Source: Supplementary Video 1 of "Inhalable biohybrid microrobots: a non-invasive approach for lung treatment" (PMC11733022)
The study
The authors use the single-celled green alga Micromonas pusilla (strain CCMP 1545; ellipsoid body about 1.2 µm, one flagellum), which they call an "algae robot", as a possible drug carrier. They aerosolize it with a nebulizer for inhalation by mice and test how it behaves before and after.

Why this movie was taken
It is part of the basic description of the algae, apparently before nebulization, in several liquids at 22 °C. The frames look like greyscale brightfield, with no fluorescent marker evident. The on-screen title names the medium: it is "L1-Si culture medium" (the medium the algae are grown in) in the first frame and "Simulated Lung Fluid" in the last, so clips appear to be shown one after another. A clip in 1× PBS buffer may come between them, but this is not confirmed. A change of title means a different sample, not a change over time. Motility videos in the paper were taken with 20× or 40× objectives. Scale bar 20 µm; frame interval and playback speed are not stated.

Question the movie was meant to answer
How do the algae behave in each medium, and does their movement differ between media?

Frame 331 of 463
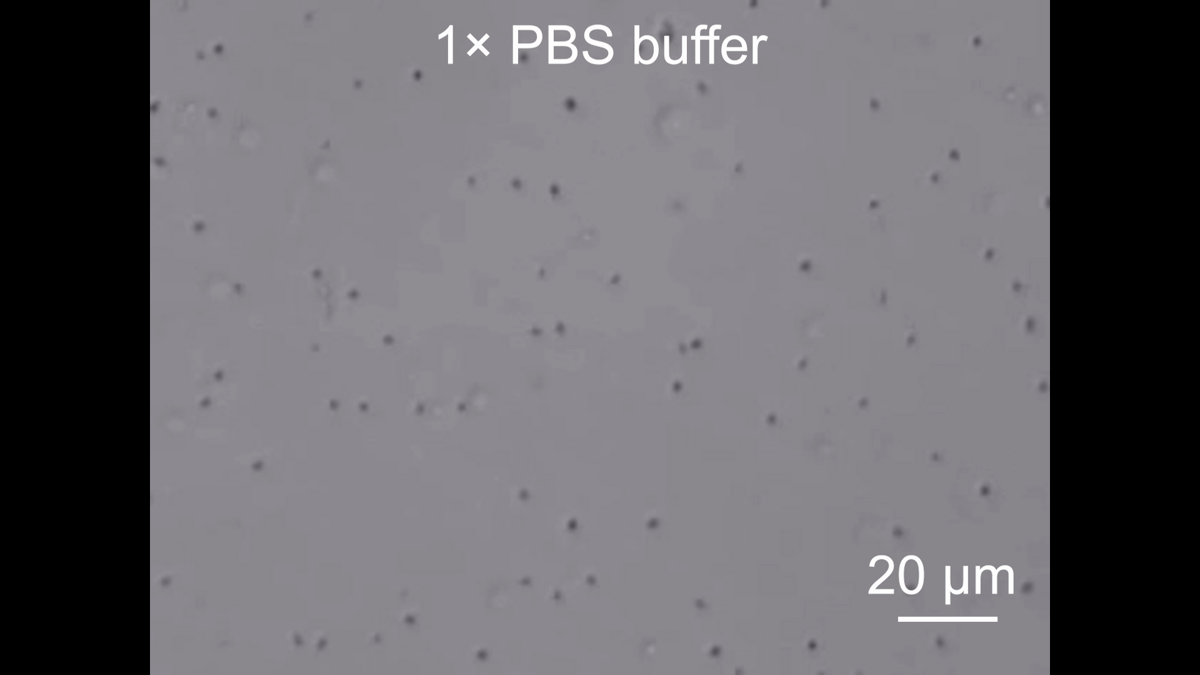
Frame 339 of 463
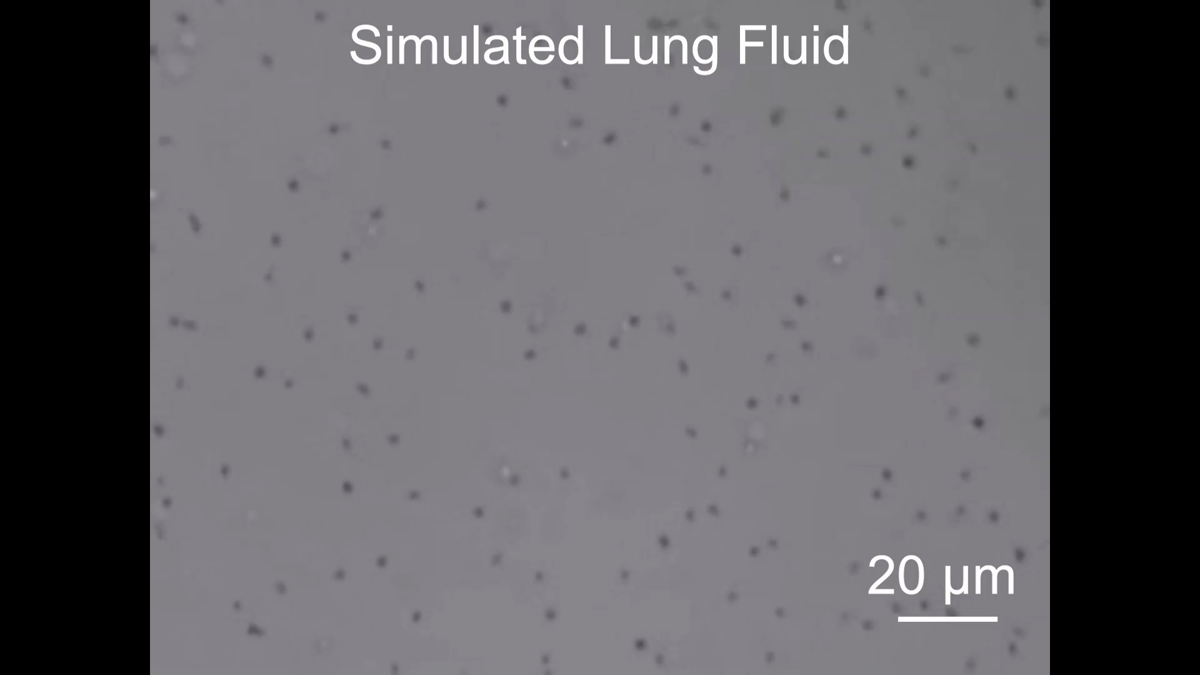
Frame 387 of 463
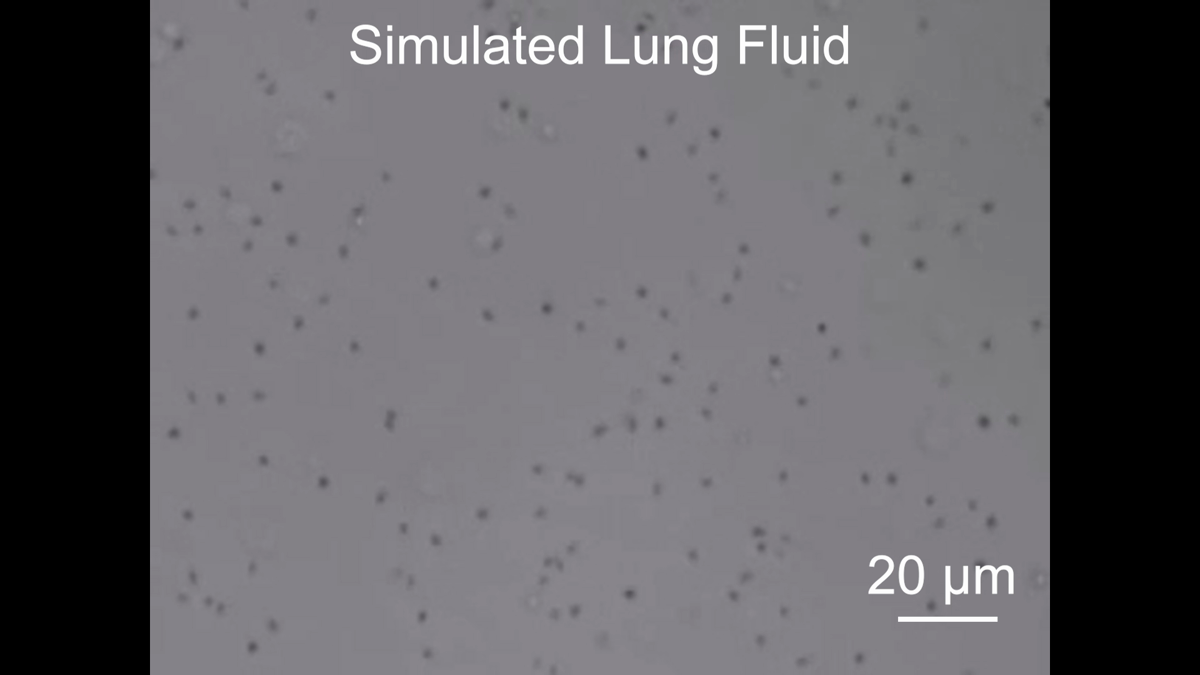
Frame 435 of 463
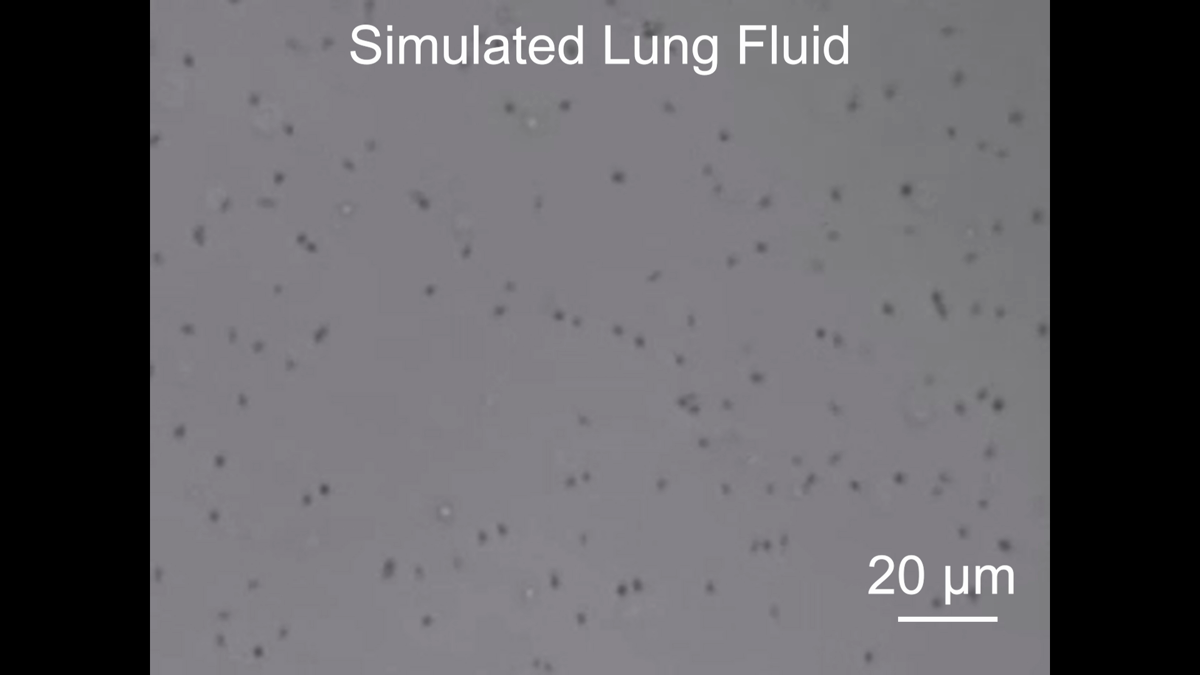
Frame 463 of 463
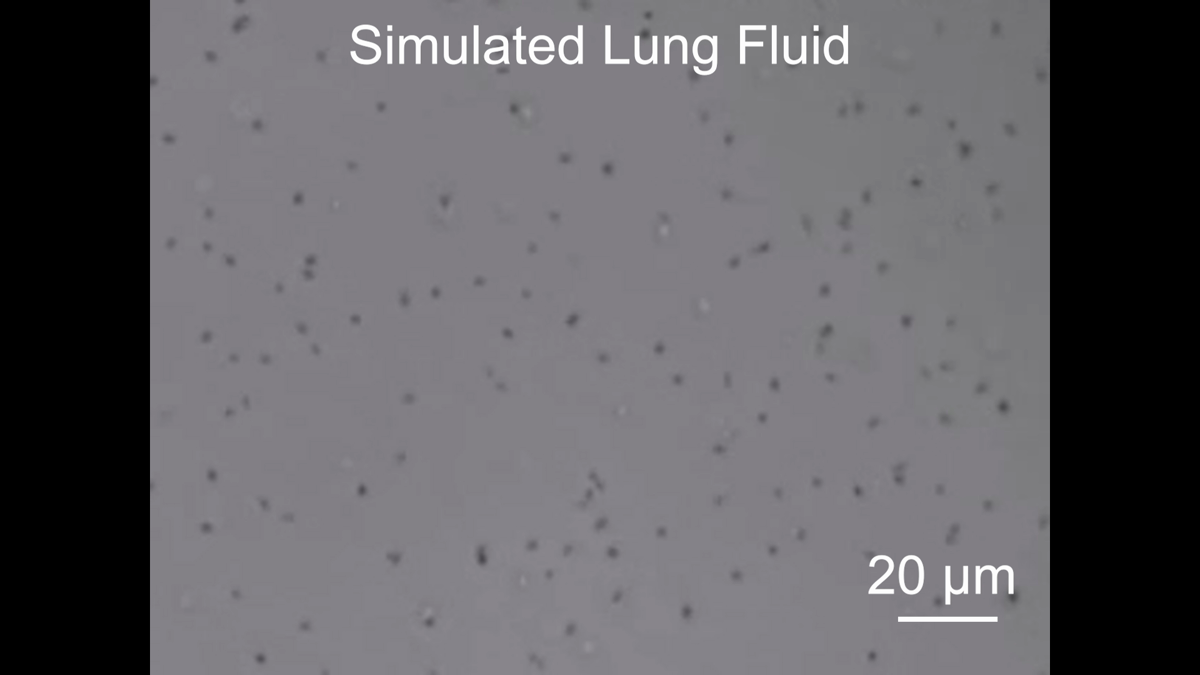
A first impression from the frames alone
Most cells in lung fluid swim in rings about half as wide as in the other two fluids, although straight swimmers keep full speed. Seen (earlier tracking): about three quarters of swimming time is tightly curved in lung fluid, against under half in L1-Si and PBS. Rings are mostly 5-8 µm across, and circlers move about 1.35 µm per frame. The few straight swimmers still make about 2.0 µm per frame. Inference: the fluid, or where cells sit in it, changes path geometry rather than general motor output. PBS probably imposes a similar osmotic drop, so low osmolarity alone is an unlikely cause. A cell that turns in place explores little, which would matter for spreading in a lung. There is one field per medium and the focal height is unknown.

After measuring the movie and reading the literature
Algae circle one way, tighter in lung fluid
Swimming algae circle one way in all three fluids and their rings are tighter in the lung-fluid clip, but with one recording per fluid and no record of focal height, the fluid cannot be told apart from how close the cells were to the glass.

What cannot be tested comes first. Focal height is not recorded, there is one field each for culture medium and PBS, and no solute was varied. Why rings are tighter in lung fluid is therefore open.

Micromonas pusilla is a one-micrometre green alga with one flagellum. The first reader saw most cells in lung fluid swim in tight rings. Tracking supports this: 68% of swimming time is on paths of radius under 6 µm, against 28% in culture medium and 26% in PBS. Among cells completing a turn (107 of 215 tracks, 42 of 168, 33 of 146), median ring diameter is 8.3, 13.7 and 13.4 µm. The commonest radius differs less, about 4 against 5 µm.

The movie carries a trap. The culture-medium and PBS clips lose every fourth source frame; the lung-fluid clip does not. Speeds per frame cannot be compared between fluids. Ring size survives a matched frame drop (8.1 µm).

Cells probably ring because they swim beside one surface. All 182 circlers turn clockwise on screen, and so do 254 of 254 in three other movies. Cells at random orientations in open water should show both senses. Cells that do both are slower in the ring: 29 of 30 in lung fluid, 29 of 34 in PBS, 37 of 50 in culture medium. Ring phases have higher contrast in all three clips, which suggests a different height, although slower cells also blur less. The reader's idea that motor output is unchanged is not shown.

Is the fluid responsible? The paper's other lung-fluid clips, filmed in fluorescence, give a mixed answer. In six of twelve, with intact or gently nebulized cells at 22 °C, rings are 8.3-9.5 µm and 30-54% of tracks are tight, between culture medium or PBS (18-23%) and the present clip (67%). The other six, harshly nebulized or drug-loaded at 37 °C, have only 2-11% tight tracks and wide rings. The fluid alone does not fix the behaviour, but a contribution is not excluded. Against my height explanation, ring cells in lung fluid have lower contrast than those in the other fluids, and their spots are no sharper. I put height or focus at 50%, the fluid at 35%, batch or density at 12%, artefact at 3%.

The parts of the paper I read do not mention rings. Supplementary Figure 4 gives equal speeds and one nearly straight track per fluid, unlike most cells in the lung-fluid clip. One-way circling at surfaces is known for bacteria and along well walls for other algae; I found no report for Micromonas. Replicate fields at known heights would decide it.

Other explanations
(a) SLF itself tightens the rings at the surface: about 35%. For: in all 6 clips of SLF cells at 22 °C that were not nebulized or were nebulized gently (Video 4 before, 1e7, 1e8; Video 5 before, 4 L, 6 L), median ring diameter is 8.3-9.5 µm against 11.2-13.8 in L1/PBS by the same method, and tight-track share is 0.30-0.54 against 0.18-0.23. Against: these are fluorescence clips with another scale bar, some may be the same recording, they are compared with a single L1 and a single PBS field, and intact cells before nebulization (0.39, CI 0.29-0.48; 0.30, CI 0.20-0.38) are well below this clip (0.67, CI 0.60-0.73). The other 6 clips (1e9, 1e10, 8 L, 10 L, Video 8 at 0 and 2 h) have tight share 0.02-0.11 and rings of 11-21 µm; those cells were stressed, or drug-loaded and at 37 °C.
(b) Different culture batch or cell density: about 12%. For: more cells in the SLF clip. Against: Video 4 1e9 and 1e10 are as dense (117-148 per frame) and have the fewest tight rings, though stressed.
(c) Artefact of frame dropping, tracking or scale: about 3%. Against: matched frame drop; spot width similar in L1 and SLF (the PBS measure failed). For: scale bars differ between movies (99 px here, 80 px elsewhere, for the same 900-px field), so an editing error is not wholly excluded.
(d) 'Geometry changes rather than motor output': not shown. Ring cells are slower, which wall drag or weaker thrust would both give; the flagellum is not visible.
(e) The reader's argument that low osmolarity is unlikely because PBS looks like L1: reasonable, but osmolarity was not measured and the SLF recipe was not read.

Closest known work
Nearest opened: PMC4438609: E. coli swims straight in bulk and in one-way circles beside a surface; sense and radius depend on the surface and the gap. Same: one-way rings together with straight paths. Differs: bacterium, simulation, no change of fluid. PMC9683786 (opened): Chlamydomonas and Pyramimonas circle along the walls of small wells with a preferred sense. Differs: rings follow the well edge, sense depends on light. Abstract only: PMC8249298, sperm with planar asymmetric beat circle at a glass interface; PMC8387022, rolling and fluid rheology set straight versus circular sperm paths; PMC5155295, Pseudomonas speed and curvature near surfaces. PMC11733022 (source): no ring data in the parts read. Left as new: one-way ring swimming in Micromonas pusilla, with ring size varying between recordings; my searches (open papers only) returned no report of it.

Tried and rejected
First tracking took frames as evenly spaced and broke tracks at the doubled steps; replaced by source-frame timing. Bright-halo counting for out-of-focus cells was too permissive and not used. Stuck cells as a focus reference (34, 14 and 22 tracks) gave inconsistent contrast (3.1, 15.0, 8.3) and did not locate the wall. Spot-width check failed for PBS. Frame drop as cause: rejected by matched control. No conversion to µm/s, since frame rates are not stated. Video 4 and Video 5 'before' clips have similar numbers and may be one recording. My first draft called the other SLF fields evidence against a fluid effect; split by treatment, they are mixed, and I raised that rival.

